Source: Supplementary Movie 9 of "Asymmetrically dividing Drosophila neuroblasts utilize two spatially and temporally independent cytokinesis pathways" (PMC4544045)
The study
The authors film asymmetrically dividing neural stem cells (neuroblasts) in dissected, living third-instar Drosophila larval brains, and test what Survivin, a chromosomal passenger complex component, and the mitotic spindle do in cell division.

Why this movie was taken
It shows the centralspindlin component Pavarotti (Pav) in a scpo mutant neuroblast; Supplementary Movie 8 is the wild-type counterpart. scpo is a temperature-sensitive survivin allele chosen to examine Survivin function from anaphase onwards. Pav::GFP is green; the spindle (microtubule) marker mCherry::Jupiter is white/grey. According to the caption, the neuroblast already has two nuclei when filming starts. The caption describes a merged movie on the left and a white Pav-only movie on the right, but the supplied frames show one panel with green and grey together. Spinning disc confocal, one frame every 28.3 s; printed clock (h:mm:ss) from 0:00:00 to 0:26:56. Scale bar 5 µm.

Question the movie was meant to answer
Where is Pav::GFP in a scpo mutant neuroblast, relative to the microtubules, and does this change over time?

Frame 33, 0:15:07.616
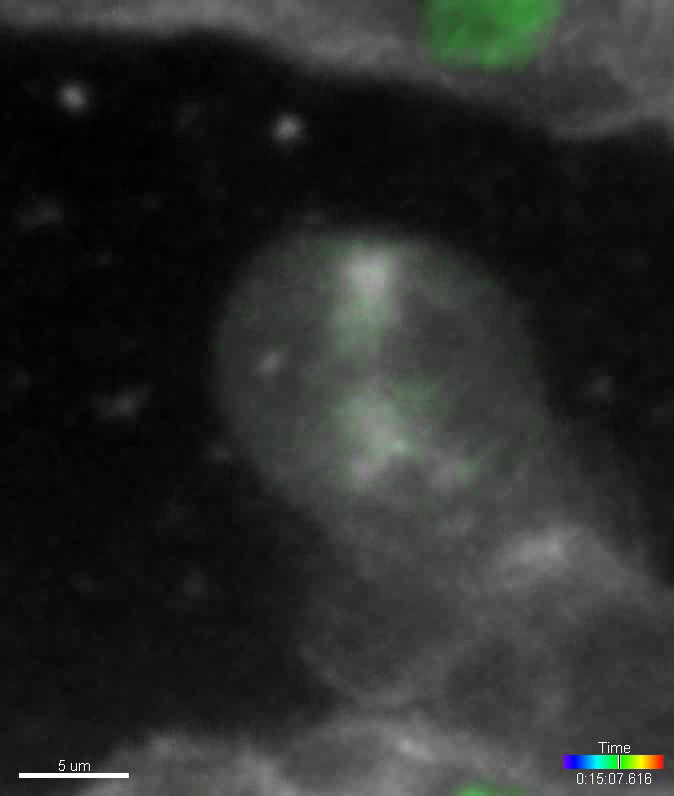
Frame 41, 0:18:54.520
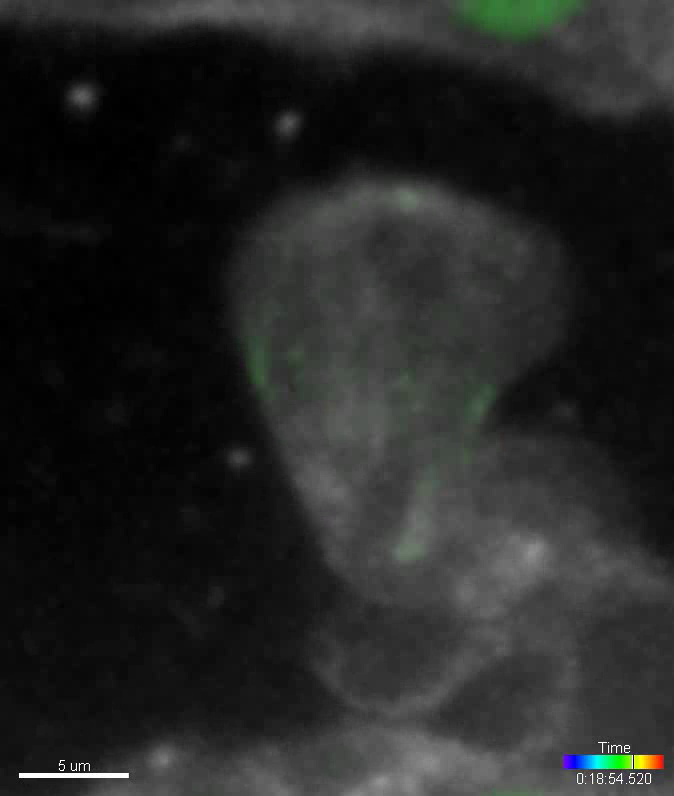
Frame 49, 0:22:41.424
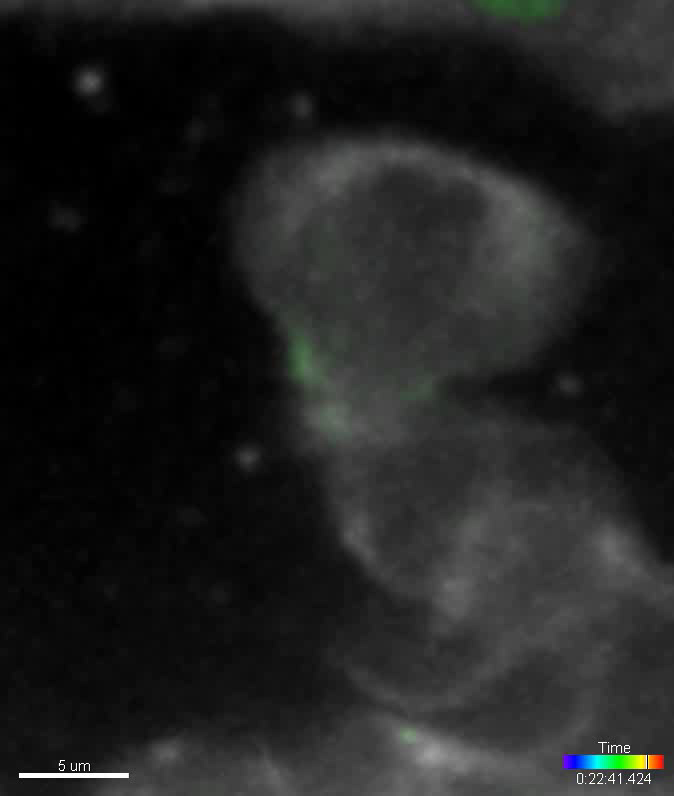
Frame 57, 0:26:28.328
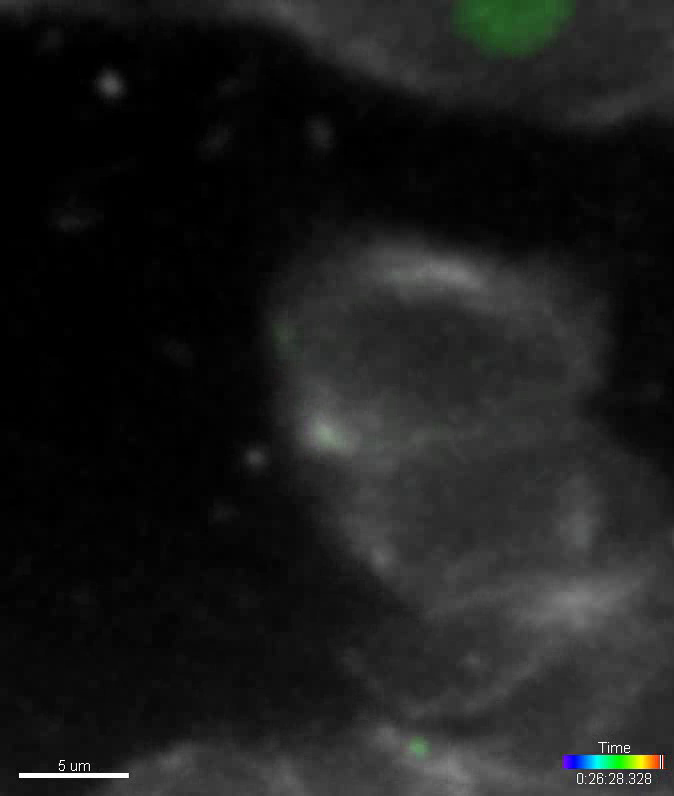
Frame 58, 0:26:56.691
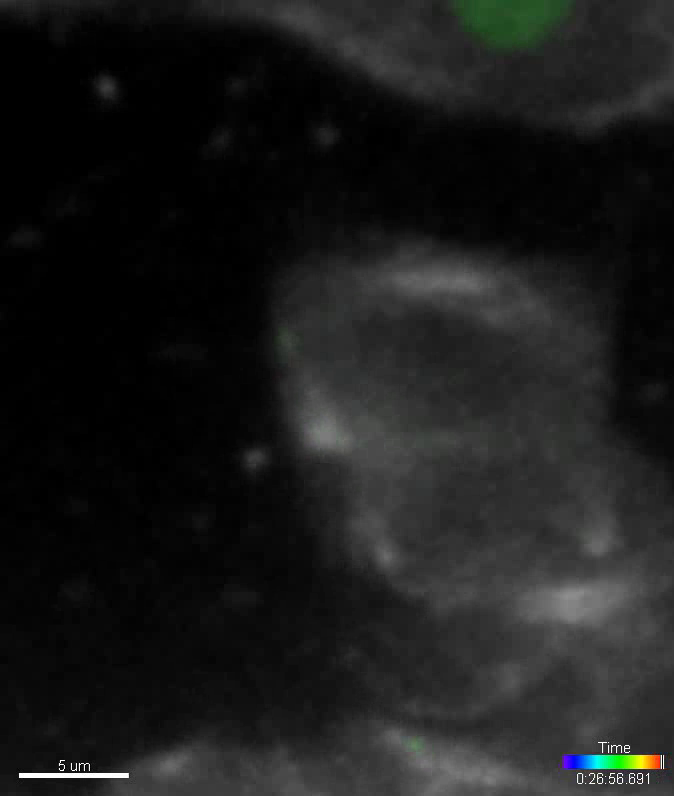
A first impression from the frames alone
Cortical and microtubule-associated Pav stay as two separate pools and do not visibly merge into one ring and midbody. Seen: Pav arrives on this flank by frame 38 as a Jupiter-poor patch. From frame 44 a second, Jupiter-rich Pav spot lies a few micrometres nearer the small lobe. Both persist, partly bridged near frame 51. The upper patch then fades, while the lower spot tightens with its microtubules. Known: centralspindlin normally couples the ring to the bundled midzone. Inference: reduced Survivin may leave Pav able to reach each site while weakening their coupling, so the cortical ring and midzone sit at different heights. The multipolar spindle, or a tilted ring cut by one plane, could also offset them.

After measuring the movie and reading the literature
Two Pav pools stay apart at failing furrow
In one Survivin-mutant fly neural stem cell, a faint patch of the division protein Pav on the cell edge and a Pav spot on the microtubules stay a few micrometres apart, most simply because the division furrow stops closing before it reaches the microtubules.

What could not be tested comes first. Whether Survivin loss weakens the link between ring and midzone needs a ring or membrane marker with Pav, in 3D, in mononucleate scpo cells. There is one scpo Pav movie, of one binucleate, multipolar cell.

Pavarotti (Pav), the motor of centralspindlin, normally works at two places in a dividing fly neuroblast: under the furrow cortex and on the microtubule bundle between the daughter nuclei. The first reader saw the two staying apart on one flank. In this cell (1 of 1) both pools are real: a Jupiter-poor patch within 1 µm of the edge from frame 38, and a Jupiter-rich Pav spot from frame 44. Equally bright microtubules elsewhere carry almost no green. They lie 3.9 µm apart at frame 44, 2.2 at 48 and 5.3 at 57. But Pav bridges them in frames 46-52, and a third Pav spot on the right stretches into a line across the division plane. They touch, then part. The late tightening is of microtubules, not Pav.

A coupling defect is not needed. In wild type (1 of 1) the pools also start apart, cortical Pav 4-5 µm beside the bundle and up to 1.9 µm from it along the axis, and come together as the ring closes. In the mutant, the span between cortical Pav patches stops shrinking at about 5.6 µm, and the cell outline, measured without Pav, narrows only to about 7-8 µm before widening. The paper's scpo furrows stall near 5 µm and reopen (n=8); its scpo and aurB myosin movies look alike (1 of 1 each, by eye). Inferred: edge Pav never reaches the bundle because the furrow stops.

Against this, the bundle drifts to 2.7 µm from the line joining the cortical patches, beyond the wild-type range, though the two were measured differently. The Pav line across the plane may be a septum, so the furrow could have gone further than the outline shows; touching lobes and a neighbour can inflate the late widths. A tilted ring and the multipolar spindle could also offset the pools.

The paper reports weak furrow Pav and 'nothing at the central spindle'. Here a weak Pav spot sits on neck microtubules in one cell; late on it may be an organising focus. Two centralspindlin pools in neuroblasts are already described (PMC10238489). What is left as new is their spacing and persistence in one scpo cell. I judge it real but ordinary.

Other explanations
Tilted continuous ring cut by one plane or projected (about 40% as a contributor): tilt of 1.4-2.8 µm and the transient bridge fit; plane versus projection was not established.
Multipolar or binucleate spindle displacing the bundle (about 35% as a contributor): several poles plus a free microtubule spot before anaphase; no mononucleate scpo Pav movie.
Lower spot becomes a centrosome or microtubule-organising focus late on (about 20%): Pav marks poles in this cell and the spot becomes one bright focus. Against: it begins as the left end of a broad Jupiter band at the neck (f43-46), and the free spot is last seen at about f36.
Near-complete one-sided ingression with a residual flank patch (about 20%): the Pav line across the plane fits; no membrane marker to test it.
Specific loss of ring-midzone coupling (about 10%): not needed, untested.
Display, codec or bleed-through making the pools (under 10%): bright-Jupiter controls negative, although a faint bridge could be clipped by the threshold.

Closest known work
PMC4544045 (source, opened): same genotype, furrow stall, weak furrow Pav; does not describe separate scpo pools. PMC10238489 (opened in passages): nearest other paper; fly neuroblasts have two centralspindlin pools, on peripheral astral and central-spindle microtubules, that compete to set furrow position (citing Thomas 2021, Cell Rep, searched for, not found, not opened). It does not test Survivin loss. PMC5177604 (abstract only): local membrane ECT2 gives unilateral furrows. The original scpo allele paper (source reference 18) was searched for, not found, not opened. Left as new: only the persistence and micrometre spacing of the two weak pools in one scpo cell.

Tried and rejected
Max-blend hiding of Pav under bright Jupiter: unlikely given the slope. Grey bleed-through at the lower spot: rejected by controls. Lower spot being the free left-hand microtubule spot: not traceable, last seen near f36. Wild-type Pav on the late bundle: not measurable, Jupiter saturates. Discarded as box failures: wild-type f48-49 axial values and wild-type f64 peak distance. Absolute Pav between movies not compared: display scaling differs.

